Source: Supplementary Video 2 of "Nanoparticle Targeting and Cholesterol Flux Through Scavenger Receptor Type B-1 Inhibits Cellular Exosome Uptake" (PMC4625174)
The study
The authors work with cultured human A375 melanoma cells and a synthetic nanoparticle mimic of high-density lipoprotein (HDL NP: a 5 nm gold core carrying phospholipids and apolipoprotein A-I). They test what the particle does to its receptor, scavenger receptor type B-1 (SR-B1), to cholesterol exchange and to the uptake of exosomes by cells.

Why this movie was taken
It is the treated condition of a live-imaging comparison; a matching movie shows untreated cells. The A375 cells stably express a GFP-SR-B1 fusion protein, and were given 30 nM HDL NP 24 hours before imaging. Single panel, greyscale, time-lapse confocal fluorescence: the bright signal is GFP-SR-B1. The nanoparticles, cell outlines and nuclei are not labelled. One frame every 2 s for 2 min (61 frames). This is the raw movie, without segmentation outlines. No clock or scale bar is printed in the frames, and the pixel size is not given.

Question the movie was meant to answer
After 24 hours with HDL NPs, how is GFP-SR-B1 distributed in the cells, and how do the GFP-SR-B1 domains behave over two minutes?

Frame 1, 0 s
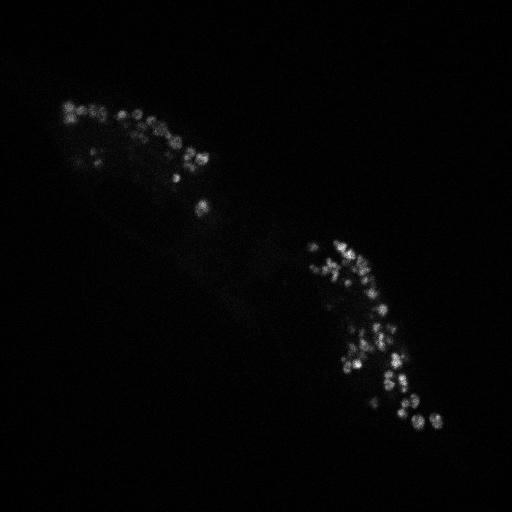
SR-B1 is a two-pass membrane receptor that normally binds HDL and lets cholesterol move both ways between the particle and the plasma membrane. Other work places it largely in cholesterol-rich membrane domains, but cells also internalise it: A375 cells carry these HDL mimics into early endosomes and multivesicular-body-like structures within hours (PMC4786789). The HDL mimic binds the same receptor, but its gold core occupies the space where natural HDL stores cholesteryl ester, so it should shift the cell's cholesterol balance and perhaps receptor organisation. Exosome uptake is thought to depend on such domains, which is why the authors ask where the receptor sits and how freely its domains move.

After 24 hours of exposure, these melanoma cells hold nearly all their detectable GFP-SR-B1 in discrete, rounded domains. A far fainter receptor signal fills the cytoplasm and nuclear rims, enough to show two dark nuclei in a long, tapering outline: probably two abutting cells, though one binucleate cell isn't excluded. Each curved band of domains lies on one side of a nucleus, just inside the cell margin, with smaller groups nearer the nucleus. Many domains touch in chains or clumps, and several larger ones look lobed or dimmer at the centre. Because the focal plane cuts through the nuclei, domains lying inside the margin are more likely endosome-like bodies in the cytoplasm than patches of surface membrane. One frame can't prove that, nor show that the particles caused the clustering.

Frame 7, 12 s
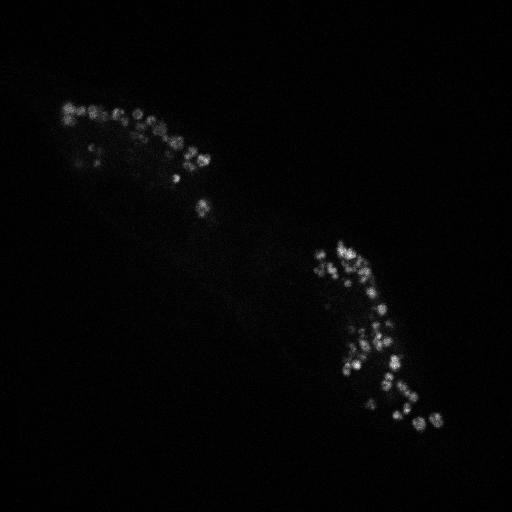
Over these 12 s the receptor stays packaged: GFP-SR-B1 domains keep their identity and mostly jostle in place, with no build-up of diffuse signal between them. The band with larger, well-spaced domains barely changes, so those domains are probably tethered or crowded. The denser band is livelier. Near one end, a compact pair dims and elongates by about 4 s, then lies in a slanting chain with a neighbour by 10–12 s. Close by, a lone inner domain shifts about its own width away from the band by 6 s and is nearly back by 12 s. At the other end, an inner domain moves about one and a half times its width, mostly within 8 s, while the group beside it regroups.

Because neighbours move independently, cell drift can't explain this. Motion within a confined space or cytoskeletal tugging probably can; the out-and-back trip suggests that a body with few neighbours can wander without being carried anywhere. The chain looks like contact, not proven fusion, and the dimming could be a domain tilting or leaving the focal plane. Such separate, shifting bodies fit endosomes or vesicle clusters better than flat membrane patches, but don't settle it.

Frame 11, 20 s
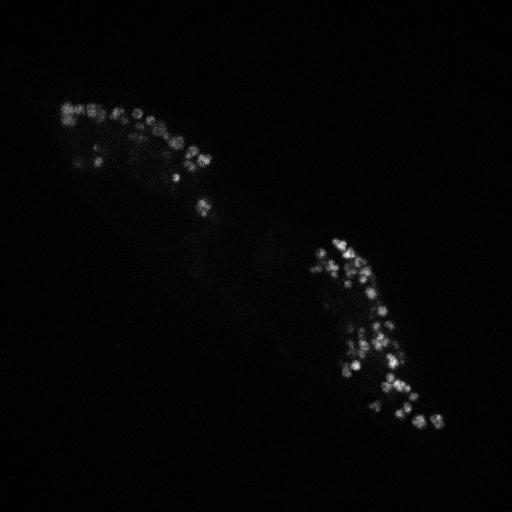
The receptor-bearing domains keep swapping neighbours without visibly losing their identity, as small bodies do when they are loosely held in a crowded space. In the denser band, the slanting chain noted earlier comes apart: its inner bodies brighten by 16 s and move against the adjacent pair by 20 s, leaving the outermost domain behind. That favours contact over fusion, and the regained signal suggests the earlier dimming was a tilt or focus change rather than receptor loss.

At the band's tip, opposite this chain, a bright elongated body creeps along the cell margin over several frames and opens a gap from its neighbour. This steadier, directed step could be cytoskeletal pulling, though a short random excursion remains possible. Midway, two neighbouring clusters draw into one compact group, while faint domains appear outside them, probably entering the focal plane. The other band still holds its order, so mobility seems to depend on local tethering or crowding.

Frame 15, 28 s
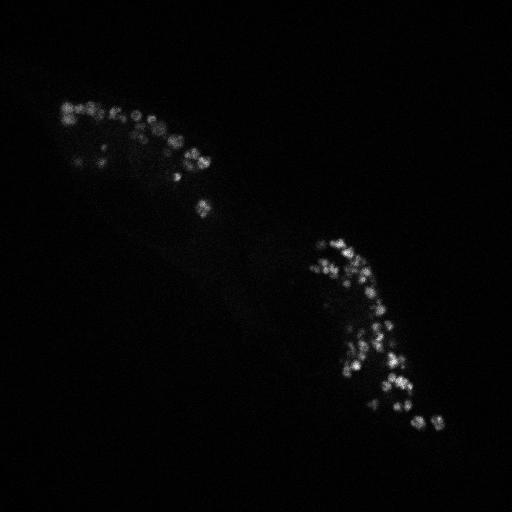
The cell keeps reshuffling its receptor-bearing domains, and contacts prove reversible. Midway along the denser band, the compact group that had just gathered opens into an elongated row by 22–24 s. Farther along, a lone domain crosses the gap to a bright chain in successive steps and sits against its end by 26–28 s. It dims on arrival, but contact, focus and fusion can't be separated here. At the opposite end, an inner domain moves toward the band's tip and fades, while the cluster it leaves spreads into a chain.

The earlier contrast between bands needs refining: the larger domains of the quieter band still hold their order, yet a small body well inside it advances steadily in one direction by more than its own width, outpacing its neighbour. That could be a short motor-driven run, or just freer diffusion of a smaller, less crowded body. Such independent travel favours vesicular carriers, though a mobile membrane patch isn't excluded.

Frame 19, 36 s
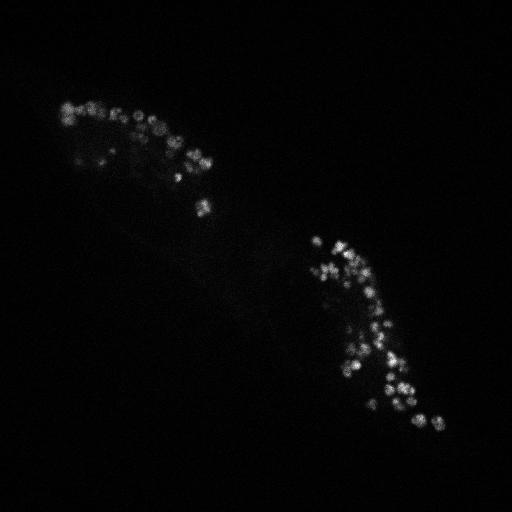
The cell still keeps GFP-SR-B1 in discrete carriers or domains, and one that seemed to be fading is recovered. At the tip of the denser band, the inner domain brightens between 28 and 32 s as it edges away from its neighbours, then stays bright. Its earlier fade was therefore probably an excursion out of the focal plane rather than receptor loss, so these bodies also move in depth, which fits vesicles better than patches on a flat membrane.

Toward the band's opposite end, a tight cluster loosens: one domain is left behind by about 32 s while its companions shift together along the presumed margin, closing on the pair ahead. Shared movement of adjacent bodies suggests a common tether or local cytoplasmic flow, though neither is visible.

In the quieter band, the small inner body keeps its heading, covering more than its own width, fastest at first and then slowing, while the domains nearby barely shift. That persistence strengthens the case for motor-driven transport, but doesn't prove it.

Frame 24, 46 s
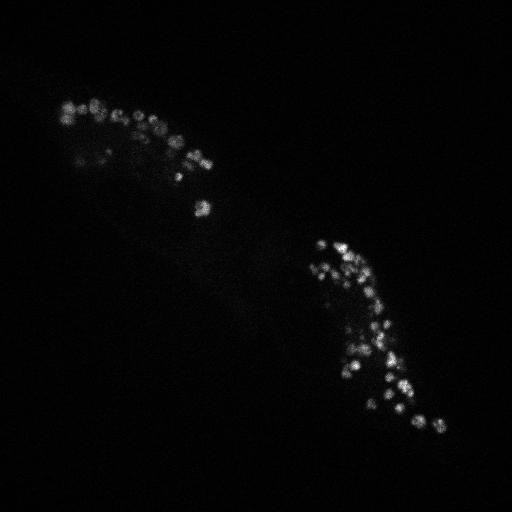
The cell now loosens one of its inner groups of GFP-SR-B1 domains, again without detectable spread of diffuse receptor. Near the tip of the denser band, a compact cluster opens from about 40 s and by 46 s is a string of separate bodies. Contact in such groups therefore doesn't commit the bodies to fusion. The tip domain that had been edging away turns back toward the bright chain, as expected of a loosely confined body rather than one on a sustained run.

At the band's other end, a bright pair swings into a slanting chain while an outer neighbour dims over 42–46 s, probably leaving focus. Just inside it, two touching bodies become one: the dimmer member is last distinct at 40 s, and a single compact body remains from 42 s. The dimmer one has probably slipped beneath the brighter, though fusion isn't excluded yet.

The isolated cluster beside the other nucleus grows broader and brighter as it turns from a trefoil into a squarer group, so more of it is probably entering focus. In the quieter band, the small inner body that had travelled stops and edges back. If the earlier advance was motor-driven, it was brief, so my case for transport weakens somewhat. Most movement still looks like confined jostling.

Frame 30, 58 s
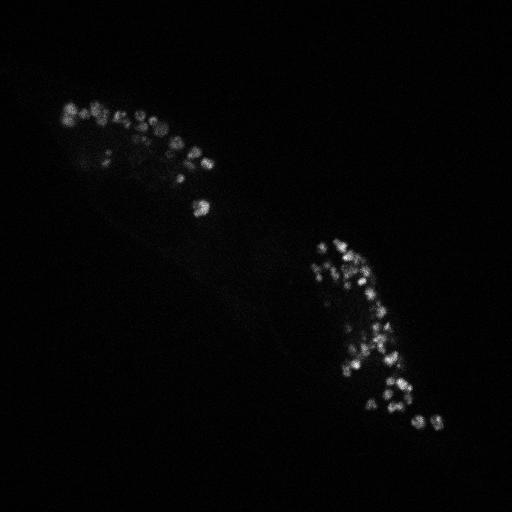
The receptor domains keep rearranging locally, and some change how many bodies they appear to contain. Near the far end of the denser band, a lone domain becomes a side-by-side doublet between 50 and 52 s and stays one to 58 s. Two bodies had occupied this spot until 40 s before appearing as one, so the simplest reading is that the hidden member has come back into view; a true division is possible but not needed. Depth movement is plausible also because a faint body just outside it brightens at 50 s, dims, and is bright again by 58 s.

Farther along, an upright cluster tilts by 52 s and keeps that slant, so its members turn together as if attached. The inner groups near the tip line up into short chains. The isolated cluster beside the other nucleus goes on gaining signal, reaching about half as much again as at the start, probably by turning more of its receptor into focus.

In the quieter band, two touching domains compact into one rounder body, which could be rotation or overlap rather than fusion. A faint inner body brightens by 52 s beside its neighbour, probably entering focus. The larger domains keep their order and diffuse receptor doesn't build up, so confined jostling still dominates.

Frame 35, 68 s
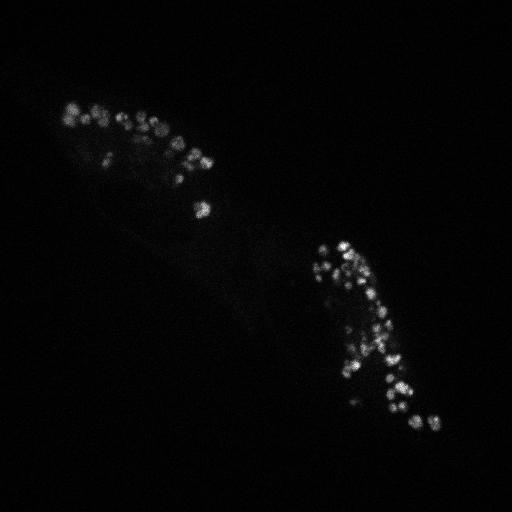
One receptor-bearing body now makes the longest quick move seen so far. Near the far end of the denser band, a lone inner domain leaves the band and crosses toward the opposite side of the narrow cell, covering about two of its own widths between 58 and 66 s, then stops. It dims sharply from 62 s, is faintest at 64 s and has partly recovered by 68 s, so it probably dipped out of focus on the way rather than losing receptor. A short motor-driven run of an endosome fits. So does a free excursion: the same body made a shorter out-and-back trip in this direction in the first 12 s.

Beside it, the side-by-side doublet seen from 52 s parts to leave a gap by 68 s. Its members are therefore separate bodies that had only overlapped or touched, as the two bodies seen at this spot before 42 s already suggested. An outer neighbour fades away over the same period, and at the band's tip an elongated body becomes compact by 62 s, probably by turning. The quieter band keeps its order, so tethering or crowding still seems to restrain most domains.

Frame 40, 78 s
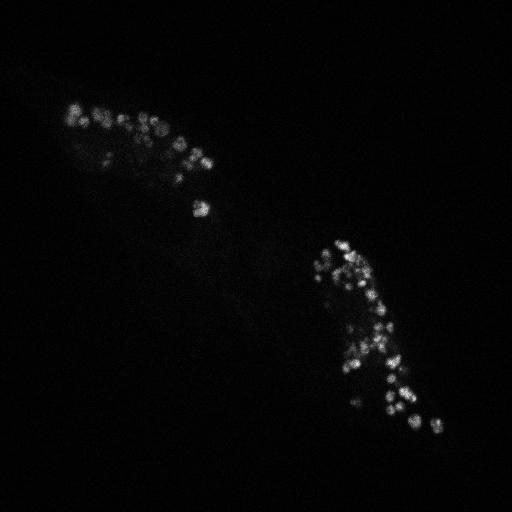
The inward run has stopped. The lone inner domain near the far end of the denser band stays almost where it was at 68 s, and by 74–78 s it looks broader and sometimes two-lobed, with no further loss of signal. If a motor drove that run, it was brief; a free excursion that then stalled fits too. Its persistence argues against progressive receptor loss.

Elsewhere along this band, attached bodies turn and touch. One pair swings from level to slanting around 74 s and holds that angle, again as if its members were joined. Midway, a small satellite closes on a larger domain and by 76–78 s forms its pointed end, which could be docking, overlap or early fusion. Near the tip, an inner body recovers from a brief dimming and moves toward a neighbour that fades from 76 s, probably through depth movement.

In the quieter band, an elongated inner body resolves into two, suggesting two touching carriers, though division is possible. A mid-sized marginal body that had bridged two large neighbours now stands off one and settles against the other, opening a gap. The order along the margin is unchanged, so confinement still dominates.

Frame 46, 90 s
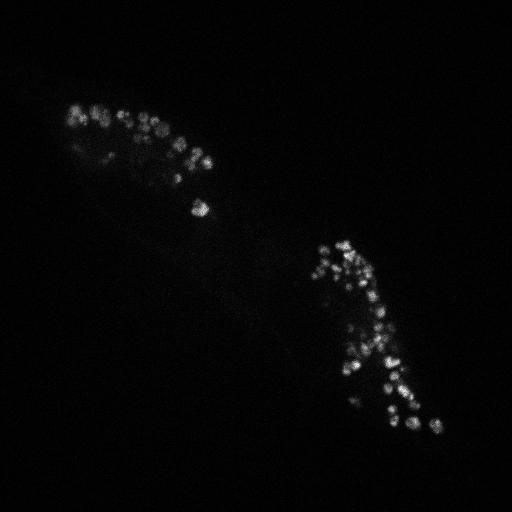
The cell goes on turning and regrouping receptor-bearing bodies without detectable release of diffuse GFP-SR-B1. Near the far end of the denser band, a touching pair swings from slanting to upright by about 84 s. It also shifts along the presumed margin, while the single domain beside it drifts the opposite way and leaves a gap. Such opposed movement between close neighbours points to local forces or confined diffusion, rather than cell drift. From 88 s another body separates visibly at the end of the adjacent bright chain; it could have come loose or entered focus.

The satellite noted at 78 s no longer forms a distinct point by 90 s, which fits fusion but equally rotation or overlap. An outer neighbour of the midway cluster fades from about 84 s, probably by moving in depth, and inner groups near the tip open into small strings.

The stalled inner domain makes no new run. In the quieter band, one small domain closes against its cluster, while the larger domains keep their order.

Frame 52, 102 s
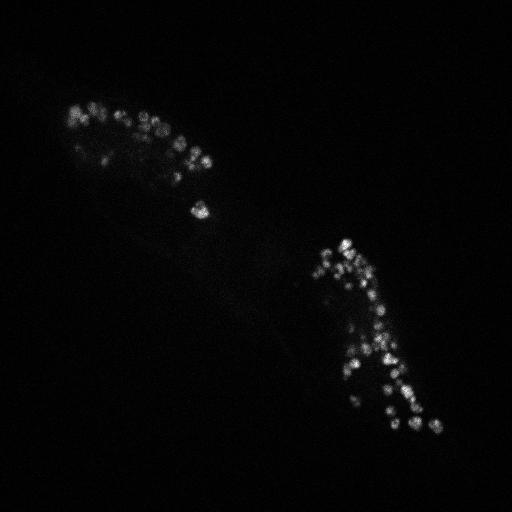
Receptor-bearing bodies keep turning and changing depth while the cell's overall GFP-SR-B1 pattern stays fixed. At the tip of the denser band, a level, elongated body becomes compact and upright within 2–4 s and then holds that pose, a quick pivot like those of attached bodies seen earlier. Beside the midway cluster, one outer body fades while another sharpens from about 98 s, probably crossing the focal plane rather than losing or gaining receptor. Near the far end, the touching pair that had swung upright opens a gap, so its members had not fused.

The stalled inner domain makes only small shifts and looks brighter and two-lobed by 102 s, further evidence against receptor loss. In the quieter band, the inner pair resolved at 78 s trades brightness: one member dims as the other brightens by 100 s. They probably tilt or move through depth, though a small in-plane shift is possible. A large two-lobed body near this band's outer end edges toward the margin, and the gap to the rest of the band widens. So even large bodies can move as a unit, although their order along the margin holds and local confinement still dominates.

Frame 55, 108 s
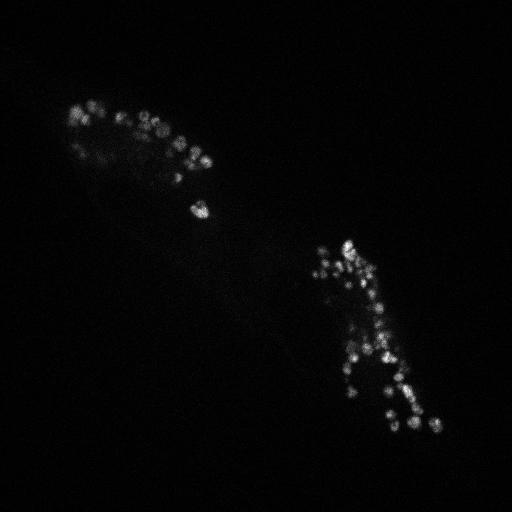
The domain that had stalled after its inward run near the far end of the denser band moves again. Over 102–108 s it travels about its own width toward the inner pair beside the nucleus, with steady steps until 106 s and then slower ones. It also turns from dim and two-lobed to compact and brighter, so it has kept its receptor. From 102 s a faint tail points from the pair toward it, and by 106–108 s weak receptor signal lies in the space between them. That could be a thin membrane tubule or a very small carrier. Stop-and-go movement with a new heading fits brief cytoskeletal pulls, or a tether, but an untethered body diffusing freely could do the same.

The inner pair it approaches opens a gap, and near the band's tip another touching pair separates, so contact again proves reversible. The two brightest tip bodies do the opposite, closing into one upright mass by 106 s with only a shallow dip between them, which fits overlap at least as well as merging.

In the quieter band, one inner body fades sharply between 102 and 104 s, probably by leaving focus. The large two-lobed body there edges a little farther out, while the other marginal domains keep their order.

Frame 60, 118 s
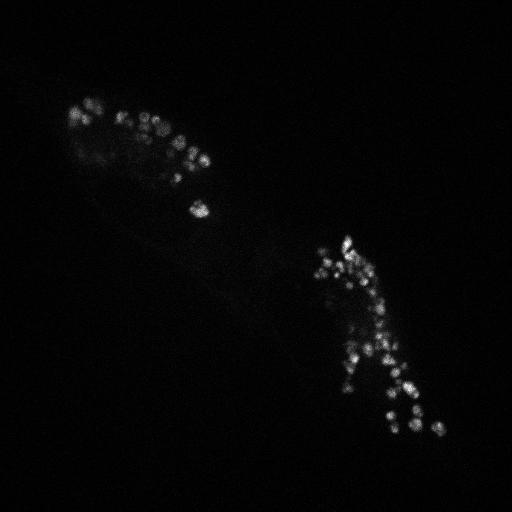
The inner domain of the denser band finishes its second run, and a thin link appears behind it. It advances by about one more width toward the inner pair until 114 s, then slips back slightly. As it closes in, the faint signal between them becomes a narrow, continuous receptor-bearing strand by 114–118 s, several times dimmer than the bodies. A membrane tubule or tether would look like this; a few small carriers in a row could too.

Other contacts still look reversible. At the band's tip, the two bodies that had closed into one mass separate again: the dip between them deepens from 112 s and is a clear dark line by 116–118 s. They had overlapped or touched rather than fused. The inner pair itself draws back together by 116–118 s. Beside the midway cluster, a small outer body becomes distinct from 112 s, having probably detached or entered focus. The bright chain near the far end shortens and leaves a gap behind it, perhaps by tilting.

In the quieter band, a faint inner pair fades from about 114 s, probably by leaving focus, while the larger domains keep their order. Over the two minutes, GFP-SR-B1 has stayed packaged in discrete, mostly confined bodies.

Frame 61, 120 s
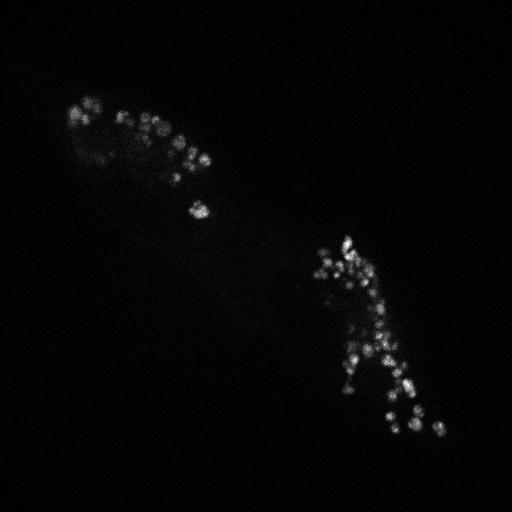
The cell makes only small adjustments in these last 2 s, and its GFP-SR-B1 stays in the same discrete bodies. Toward the far end of the denser band, the bright elongated body swings from slanting to more upright. Its two ends keep their contact, so it probably pivots as a joined pair, while the single domain on its inner side shifts slightly the other way. The thin strand between the inner domain and its neighbouring pair is still there. An inner pair near the tip also levels out. These moves are within the confined jostling seen throughout, and with no later frame I can't say whether they persist.

In the quieter band the larger domains hold their order. One body of middling size there still shows its receptor as a ring around a dim centre, as it has done since the start, while other bodies of similar brightness are filled. A ring that lasts two minutes isn't noise or a passing focus change; it fits receptor in the limiting membrane of a vesicle.

The movie ends with the receptor still packaged and mostly locally restrained. Endosome-like carriers are clearly the better fit, though without an endosome marker surface membrane folds aren't excluded.

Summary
SR-B1 binds HDL and exchanges cholesterol with it. The HDL mimic engages the same receptor, but its gold core replaces the natural cholesteryl ester store. After 24 hours of exposure, these melanoma cells hold nearly all visible GFP-SR-B1 in discrete rounded bodies, in two curved bands. Faint receptor in the cytoplasm and nuclear rims shows that each band lies between a nucleus and the cell margin. That pattern lasts the full 120 s, and the faint cytoplasmic signal doesn't rise beyond the background.

Within it, bodies jostle, pivot and swap neighbours, and most contacts that can be followed come apart again: a chain at 10–12 s opens by 20 s, two bodies that look like one at 42–50 s are two again from 52 s, and a tip mass formed by 106 s is clearly divided by 116 s. Bodies also fade and return (28–36 s), probably by moving in depth. Longer moves are few: a small body in the quieter band covers about three widths over 18–38 s, and a lone inner domain in the denser band goes out and back by 12 s, crosses two widths at 58–66 s, stalls, then moves another two widths or so by 114 s. Brief motor pulls, a tether or free diffusion could explain these.

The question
Receptor distribution is clear: the 0, 28, 68, 102 and 120 s frames all show GFP-SR-B1 in separate bodies beside the nuclei, with little diffuse signal. Behaviour is fairly clear too: mostly confined movement and reversible contact, with short excursions.

The untreated movie gives a comparison. There the bodies are smaller (about two thirds the diameter, with nuclei of roughly similar apparent size), more scattered, and more of them make long moves; typical displacement over 20 s is about 1.7 times larger, and the receptor pattern resembles itself less after 20 s (correlation 0.26 against 0.61). The exosome-treated movie falls between for movement. So larger, clumped and slower bodies go with HDL NP treatment, but this is one field per condition, pixel size isn't given, and bigger bodies keep a pattern correlated for longer, so the movies alone don't prove the cause. The bodies' identity isn't settled either; I favour endosome-like carriers. Neither cholesterol exchange nor exosome uptake is visible.

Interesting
First, one body in the quieter band is a ring with a dim centre for the whole movie, and a neighbour is a persistent crescent, while the focal plane passes through the nuclei. Receptor in the limiting membrane of endosomes or multivesicular bodies would look like this, and A375 cells are known to carry these particles into such compartments (PMC4786789). I'm fairly confident these are vesicles; Rab5, Rab7 or plasma-membrane markers with super-resolution imaging would test it.

Second, a thin receptor-bearing strand appears between the lone inner domain and a neighbouring pair, faintly from 106 s and clearly from 114 to 120 s, as the domain approaches. It could be a tubule, a tether or a row of small carriers. I'm sure of the signal but not its nature; faster imaging with a membrane dye, with and without nocodazole, would help.

Third, larger bodies tend to be less mobile: the single large domains hold their places while the two farthest travellers are smaller. The rule isn't strict, since one small bright body in the quieter band stays put throughout and a large two-lobed one shifts outward over about 90–108 s, so crowding or tethering probably matters as well as size. Separately, the isolated cluster beside one nucleus gains about half its signal and broadens, mostly between 24 and 60 s, more than bodies in general. Turning into focus is the likeliest cause; fast z-stacks would tell.

